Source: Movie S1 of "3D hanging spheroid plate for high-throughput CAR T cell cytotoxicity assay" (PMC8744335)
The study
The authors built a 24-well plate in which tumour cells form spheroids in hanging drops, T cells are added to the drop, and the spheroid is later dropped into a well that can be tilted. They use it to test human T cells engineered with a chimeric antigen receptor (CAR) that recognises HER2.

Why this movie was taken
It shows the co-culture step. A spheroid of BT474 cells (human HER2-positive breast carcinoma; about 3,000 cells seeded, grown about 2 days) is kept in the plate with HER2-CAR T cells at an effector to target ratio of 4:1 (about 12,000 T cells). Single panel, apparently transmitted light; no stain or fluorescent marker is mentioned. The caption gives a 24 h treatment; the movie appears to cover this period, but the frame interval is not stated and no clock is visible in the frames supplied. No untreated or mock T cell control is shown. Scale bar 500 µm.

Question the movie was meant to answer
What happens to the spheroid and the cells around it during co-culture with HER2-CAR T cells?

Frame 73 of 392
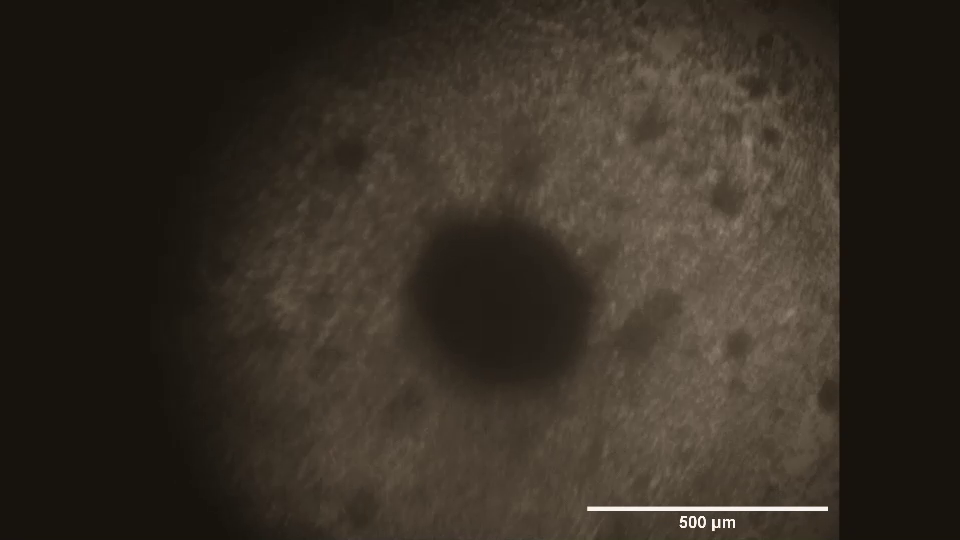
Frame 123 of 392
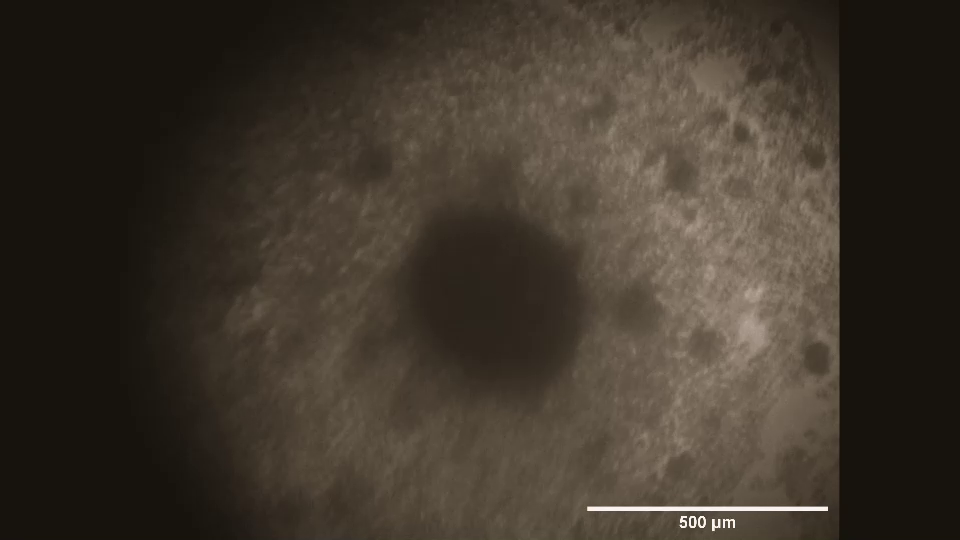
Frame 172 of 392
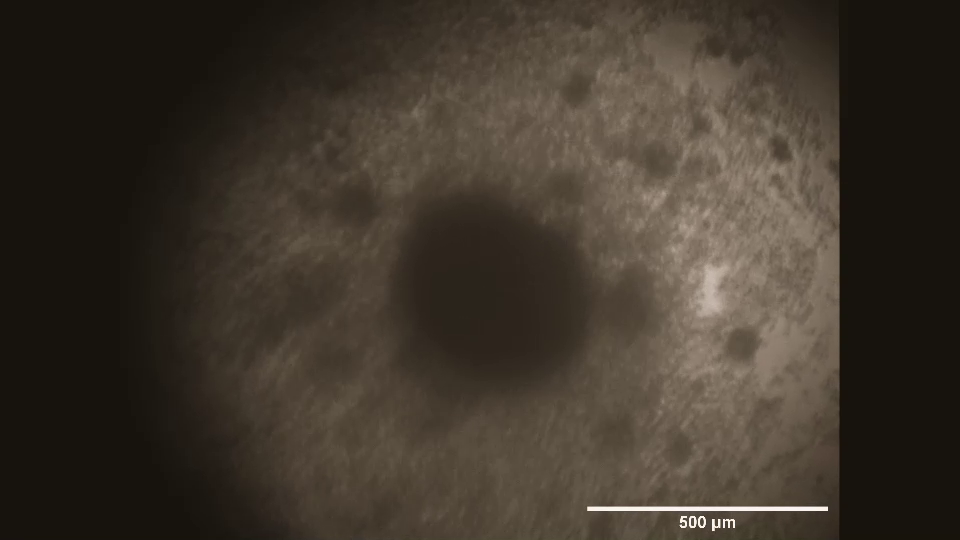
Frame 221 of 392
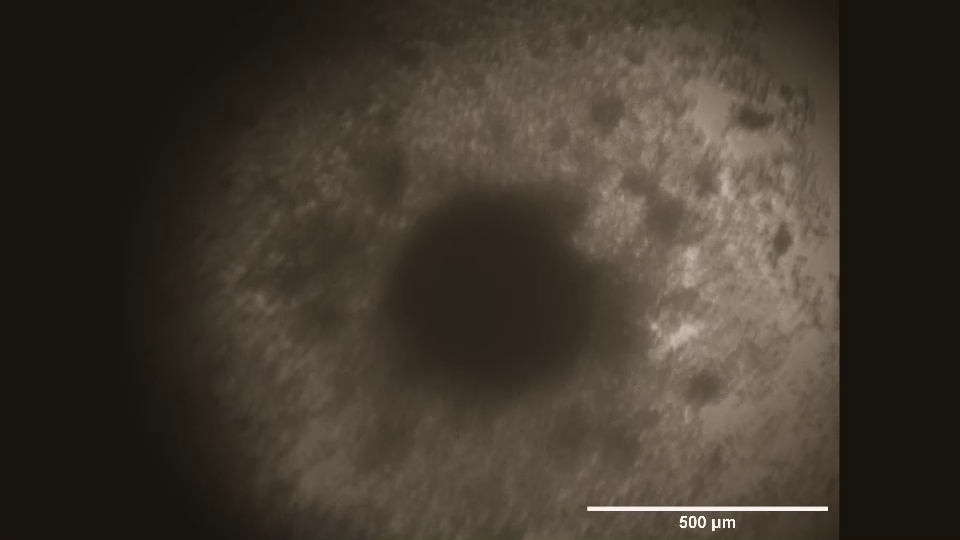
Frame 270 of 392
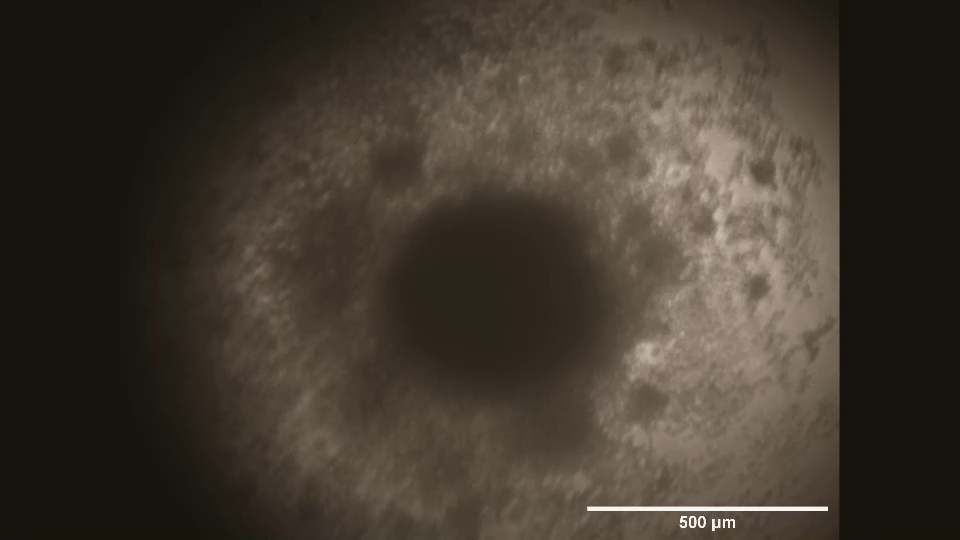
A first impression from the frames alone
The loose cells behave as one cohesive raft: it converges on the tumour while its rotation reverses. Seen: clumps and a cell-poor gap keep their relative order while they move inward. They turn counter-clockwise until about frame 178, then clockwise, and the inward part persists through the reversal. Cell-free space widens behind the carpet's outer edge. Established: cells in an open hanging drop settle on the air-liquid meniscus, which offers little solid substrate for traction. Inference: flow explains the turning, but an inward part that survives reversal needs another cause. Candidates are sliding to the drop's low point, capillary attraction between floating masses, drop shrinkage, or active contraction of a T cell network. Delivery of CAR T cells to the tumour may then be a collective mechanical process rather than individual homing.

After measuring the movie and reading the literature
Immune cells drift inward through swirl reversal
In one hanging drop, the layer of loose cells around a tumour ball moved steadily inward, mostly in step with its neighbours, and kept doing so when its slow swirl changed direction; the cause, and whether the cells are truly stuck together, is untested.

The tests that would name the cause are absent: no beads, fixed cells, mock T cells or contraction blockers in a drop, and only one drop. The one cohesion test I could run came out against the strong claim. So the motion is real, but 'one cohesive raft' and its mechanism are not shown.

The motion: a breast tumour spheroid hangs in a drop amid a dense layer of loose cells after HER2-CAR T cells were added. I followed the same patches through the swirl reversal (frames 140-212). Of 362 starting points, 84 passed a forward-and-back check. All 84 turned counter-clockwise and then clockwise, and 73 moved inward in both halves, by about 34 um each time. This held for 56 of 56 patches on the right and 8 of 8 on the left, but only 9 of 20 at the top; none could be followed at the bottom. Whole-field fits, checked on a synthetic movement, give inward motion in every epoch, and inward speed does not follow swirl speed (r = -0.03). Between about 350 and 700 um, inward speed grows roughly with distance. Later, 120 of 371 patches could be followed and 99% moved inward, ending 14% closer.

Against a single raft: patches keep 87% of their nearest neighbours, but a perfectly smooth current of the same size would keep 94%. Fine texture rearranges, the sheet deforms, and early tracking is sparse.

Cause: the swirl is most simply a current or disturbance. For the inward part I favour slow compaction of a sticky layer (about 0.4) over passive settling and crowding on the curved drop surface (0.33) and smooth surface flow (0.2). The drift looks hundreds of times slower than free cells should slide, by my rough estimate if the movie spans 24 h, and cells in another hanging-drop device settle in 30 min but aggregate over hours. In the paper's agarose wells, mock T cells stay spread while CAR T cells gather into a lobed mass. These are hints from other settings. Active T cell contraction is untested.

The passages I read mention only loose attachment of cells for this movie, all seven figures are endpoints or schematics, and the other two movies cannot test it. Fig. S2 could not be opened. The nearest paper I opened reports CAR T cell swarming as individual tracks in collagen. What is left as new is a measured collective inward drift in one hanging drop that survives a swirl reversal.

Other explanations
1. Passive settling or crowding toward the drop's low point, about 0.33. For: a spherical cap also gives speed proportional to distance; late slowing fits crowding. Against: very slow for free cells; no consistent clump speed advantage (noisy); Fig. 3A mock carpet. The convergence centre was too uncertain to tell tumour from low point.
2. Smooth surface flow or shrinkage of the drop surface carrying cells inward, about 0.2. For: it carries clumps and carpet alike, keeps neighbours, and flow is the simplest cause of the swirl. Against: inward speed does not follow swirl. Parafilm wrapping is stated for spheroid formation only; a different humidified device lost under 2% weight a day, so evaporation here is unknown.
3. Individual chemotaxis or swarming, about 0.04. For: CAR T cells swarm in collagen. Against: coherent reversal of 84 of 84 patches shows they are carried, though slow crawling within a carried layer is not excluded.
4. Capillary attraction between floating masses, about 0.02: inward speed falls near the tumour, but tracking there is biased by the static halo.
5. Zoom, focus, drift or splice artefact, about 0.01.

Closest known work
Nearest: PMC7669268 (passages opened): human CAR T and other T cells converge on antigen-bearing tumouroids through CCL3/CCL4 signalling. Same: mass arrival at a tumour. Differs: individual tracks in collagen. Left as new here: a quantified inward drift of a T cell layer in a hanging drop that persists through a swirl reversal, in one drop.
PMC8869754 (passages opened): cells settle in a hanging drop in 30 min, aggregate in 12 h, compact by 45 h. Same: slow compaction in a drop. Differs: hFOB cells, no tumour target, no flow field in the passages read.
PMC5822344 (passages opened): E. coli microcolonies move as rafts at an air-liquid interface, turning either way. Same: turning raft. Differs: self-propelled bacteria; no contraction onto a target.
PMC6928160 (passages opened): dripper design and protocol; no T cells in passages read.
PMC6143661 (search result only): LFA-1/ICAM-1 T cell aggregates in tumours. PMC6718406 (search result only): capillary attraction of floating drops.

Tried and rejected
Cohesion from neighbour keeping: rejected as evidence, since smooth flow keeps 0.94 and the data 0.87. Clumps sliding faster than carpet: no consistent difference, noisy. Convergence centre to separate tumour from drop low point: intervals too wide except in 180-278, where they lie near the tumour. Cell-free margin by texture: inconclusive. Stage jump at the reversal: centroid steps of 1-1.5 px, like others elsewhere. First radial profiles used a misplaced centre, redone about the measured centre.

